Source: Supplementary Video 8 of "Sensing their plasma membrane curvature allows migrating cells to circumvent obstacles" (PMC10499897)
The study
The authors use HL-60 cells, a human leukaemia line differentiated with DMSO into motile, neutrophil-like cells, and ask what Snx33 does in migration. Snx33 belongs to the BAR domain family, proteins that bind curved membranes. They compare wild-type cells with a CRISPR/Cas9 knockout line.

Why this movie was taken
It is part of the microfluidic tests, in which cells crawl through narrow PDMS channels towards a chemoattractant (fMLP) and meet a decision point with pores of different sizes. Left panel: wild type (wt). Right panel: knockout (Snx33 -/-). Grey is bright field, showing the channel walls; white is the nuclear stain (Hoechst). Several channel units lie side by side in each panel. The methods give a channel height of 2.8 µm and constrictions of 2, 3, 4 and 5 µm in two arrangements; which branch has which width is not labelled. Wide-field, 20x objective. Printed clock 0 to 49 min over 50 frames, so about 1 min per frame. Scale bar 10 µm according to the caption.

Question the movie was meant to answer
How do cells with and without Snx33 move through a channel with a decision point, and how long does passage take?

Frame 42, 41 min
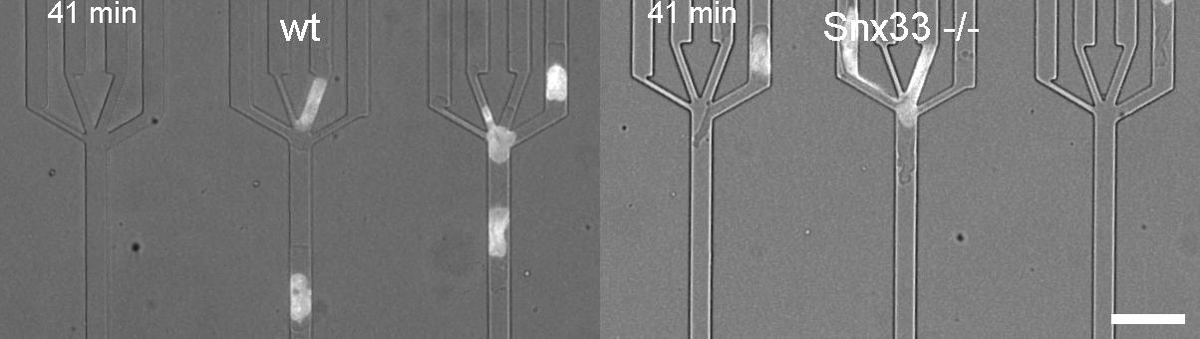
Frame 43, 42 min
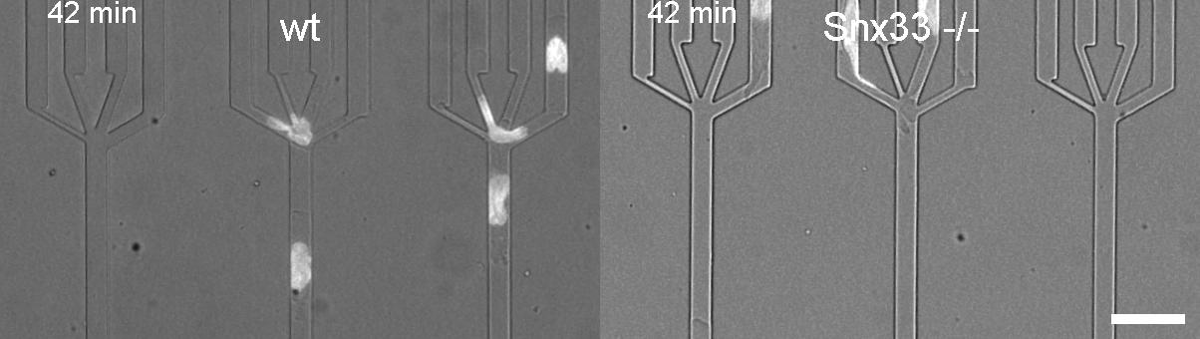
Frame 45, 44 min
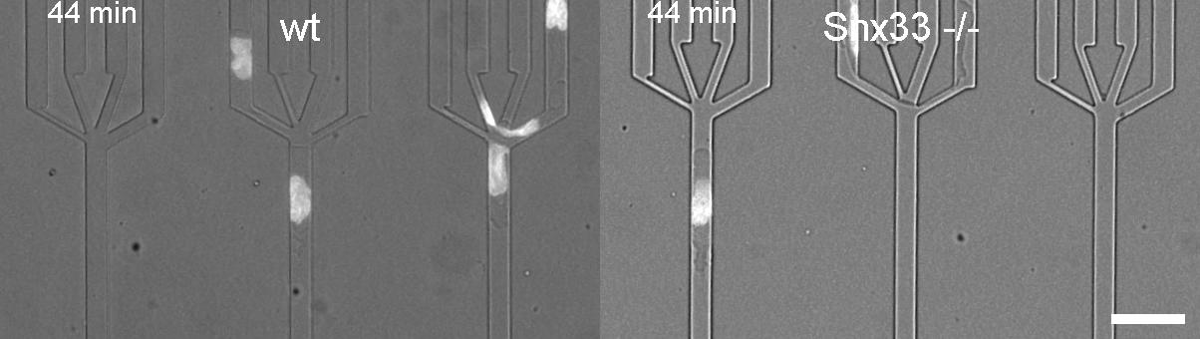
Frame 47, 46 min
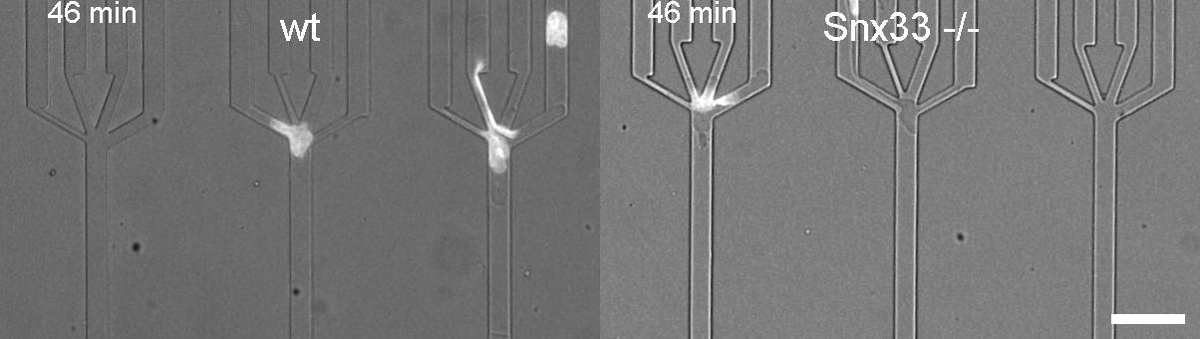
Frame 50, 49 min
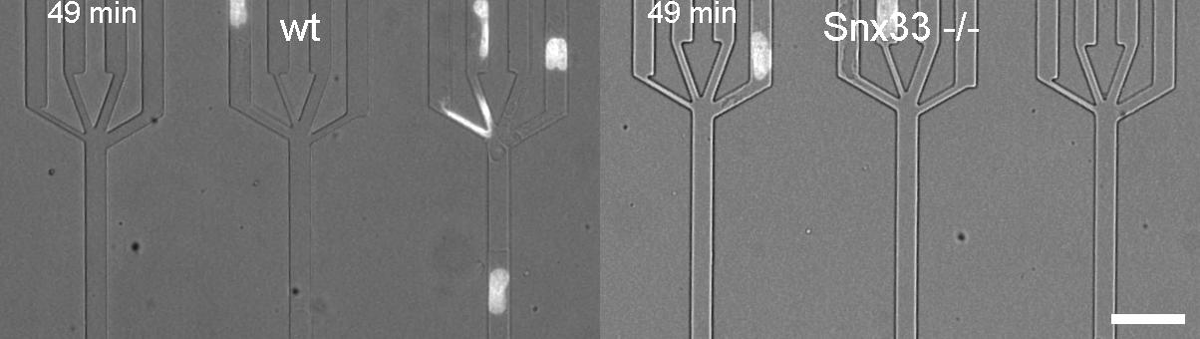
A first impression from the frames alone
A nucleus comes down an exit whose arm no nucleus was seen to pass. In the frames, a knockout nucleus appears at 47 min in the exit above the 2 µm arm and stops at the arm's mouth. No nucleus enters that exit through its arm during the movie. The cell therefore passed before recording, entered from the far side, or crossed from another exit where the channels may connect beyond the field. Inference: other 'reversing' cells might also have changed exits out of view, so a return is not necessarily a reversal along the same path. The stop at the arm also suggests a nuclear size limit near 2 µm, at least over these minutes.

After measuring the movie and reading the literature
A returning cell pauses above the tightest gate
In the last two minutes of the movie one knockout cell comes back down an exit and rests above the tightest, 2 µm gate; cells that turn back are already known, and about 50 knockout nuclei pass 2 µm gates going forward in the companion movie.

What cannot be tested comes first: where this cell had been, why it turned, and whether it would have gone on. It is one cell, seen for two minutes at the movie's end.

The event itself is real. A knockout nucleus appears at 47 min in the exit above the middle unit's inner-left arm and stays there to 49 min. A minute before, only cell edges are visible at the top of that exit, so it came from above. The arm is the narrowest: the spacings of all 12 knockout arms fit 2, 3, 4 and 5 µm on one line. No nucleus was in that arm in 50 of 50 frames, by a test that catches a nucleus in a 3 µm arm. The material in the junction at the same time appears to belong to another cell that is withdrawing.

The first reader is right that the history is unknown and that a return need not retrace its path: 1 knockout cell in the left unit comes down its 5 µm arm and goes up another. A crossing just out of view is less likely, since Fig. 4a shows separate exits for roughly 74 µm, and none is needed: in Video 9, in straight channels, 3 knockout nuclei and at least 1 wild-type nucleus move down beyond the gate. One of these knockout nuclei rests at the 2 µm gate for about four minutes and goes back.

A nuclear size limit near 2 µm is not supported. Tracking finds about 50 knockout passages up through 2 µm gates in Video 9 and none that reached the gate from below and gave up. One passes the gate where the returning nucleus had rested a few minutes before. HL-60-derived neutrophils are reported to pass 1 µm gates. Against this, gates do slow nuclei, and in one wild-type channel nuclear signal sits at the gate for 75-80 frames. No downward passage was seen, but only one nucleus came down to a gate in Video 9. Video 9 channels are also slightly higher. An absolute limit is refuted; a resistance, or a gate harder to pass backwards, is not.

Arrest and retrotaxis are already scored behaviours of DMSO-differentiated HL-60 cells in fMLP, with 18.5% and 7.5%. The source paper analyses only cells that moved through the entire channel. Supplementary Fig. 12 could not be opened.

A practical by-product: by the arm widths the printed scale bar is about 27 µm, not 10 µm.

A field reaching the exit ends, and recording from before loading, would settle the history; matched wild-type returns to 2 µm gates would test the valve idea.

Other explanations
(1) Passed the 2 µm arm before recording, then returned: about 35%, not testable here.
(2) Entered at the far end, or left by another exit and re-entered: about 50%, not testable here. Fig. 4a shows separate exits with no cross-links for about 74 µm, so a crossing just out of view is unlikely if the design is the same. The cell leaving the next exit at frame 43 would need about 150 µm or more in 5 min, barely possible at 55-100 px/min (20-36 µm/min).
(3) Nuclear size limit near 2 µm: under 5% as an absolute limit. Automated tracking of Video 9 gives 51 upward knockout passages through 2 µm gates (about 50; at least one probable double count in x=844), and no knockout nucleus that went up to the gate and gave up; three tracks are merely cut by linking or the movie's end (checked on kymographs). In x=643 another nucleus passes in frames 76-77 the gate where the returning one had rested. In Video 8 a wild-type nucleus fills its 2 µm arm in frames 49-50, without completing passage.
Against my reading: the gates do resist. Knockout nuclei can take about 8-10 frames (x=561, 885), wild-type about 15 (x=147), and in wild-type x=432 nuclear signal sits at or across the gate for about 75-80 frames. Downward passages in Video 9 are 0, with only 1 nucleus known to have come down to a gate. In Video 8 no knockout nucleus was seen in any of the three 2 µm arms (wider arms were open; low scores there are flicker). Height differs: 2.8 against 3.13 µm. A slowing or directional barrier is thus not excluded.
(4) Splice or drift artefact: under 2%. Drift of 4.75 px was corrected; no duplicated frames.
(5) Went up the arm between frames 47 and 48: under 2%.

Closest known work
PMC7804120 (passages read), nearest: DMSO-differentiated HL-60 cells in tapered channels under fMLP are scored as persistent, arrested, oscillating or retrotactic; 18.5% arrest, 7.5% retrotaxis, average critical cross-section about 10 µm². Same: cell type, attractant, nuclear stain, pausing and turning back in confinement. Differs: one tapered channel, no knockout, no branches. Left as new: only that a single Snx33 knockout cell does this at a 2 µm arm.
PMC4796365 (passages read): HL-60-derived neutrophils pass 1 µm constrictions; bears on the size-limit claim.
PMC10150694 (passages read): HL-60 cells at symmetric forks retract the losing front; resembles the junction body.
PMC10309577 (passages read): nuclear shape and speed in narrow paths.
PMC8595366 (search opening only): reversal in straight channels.
PMC7217284 not available.

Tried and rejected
Linking the junction body to this cell: difference images tie it to the outer-left cell instead. Looking for cytoplasm inside the 2 µm arm: drift and focus change swamp it. Naming the cell's earlier path from timing: not decidable. Low arm scores in many units at frames 33 and 46: global flicker, not nuclei. Comparing return rates between genotypes: too few cells, not done.

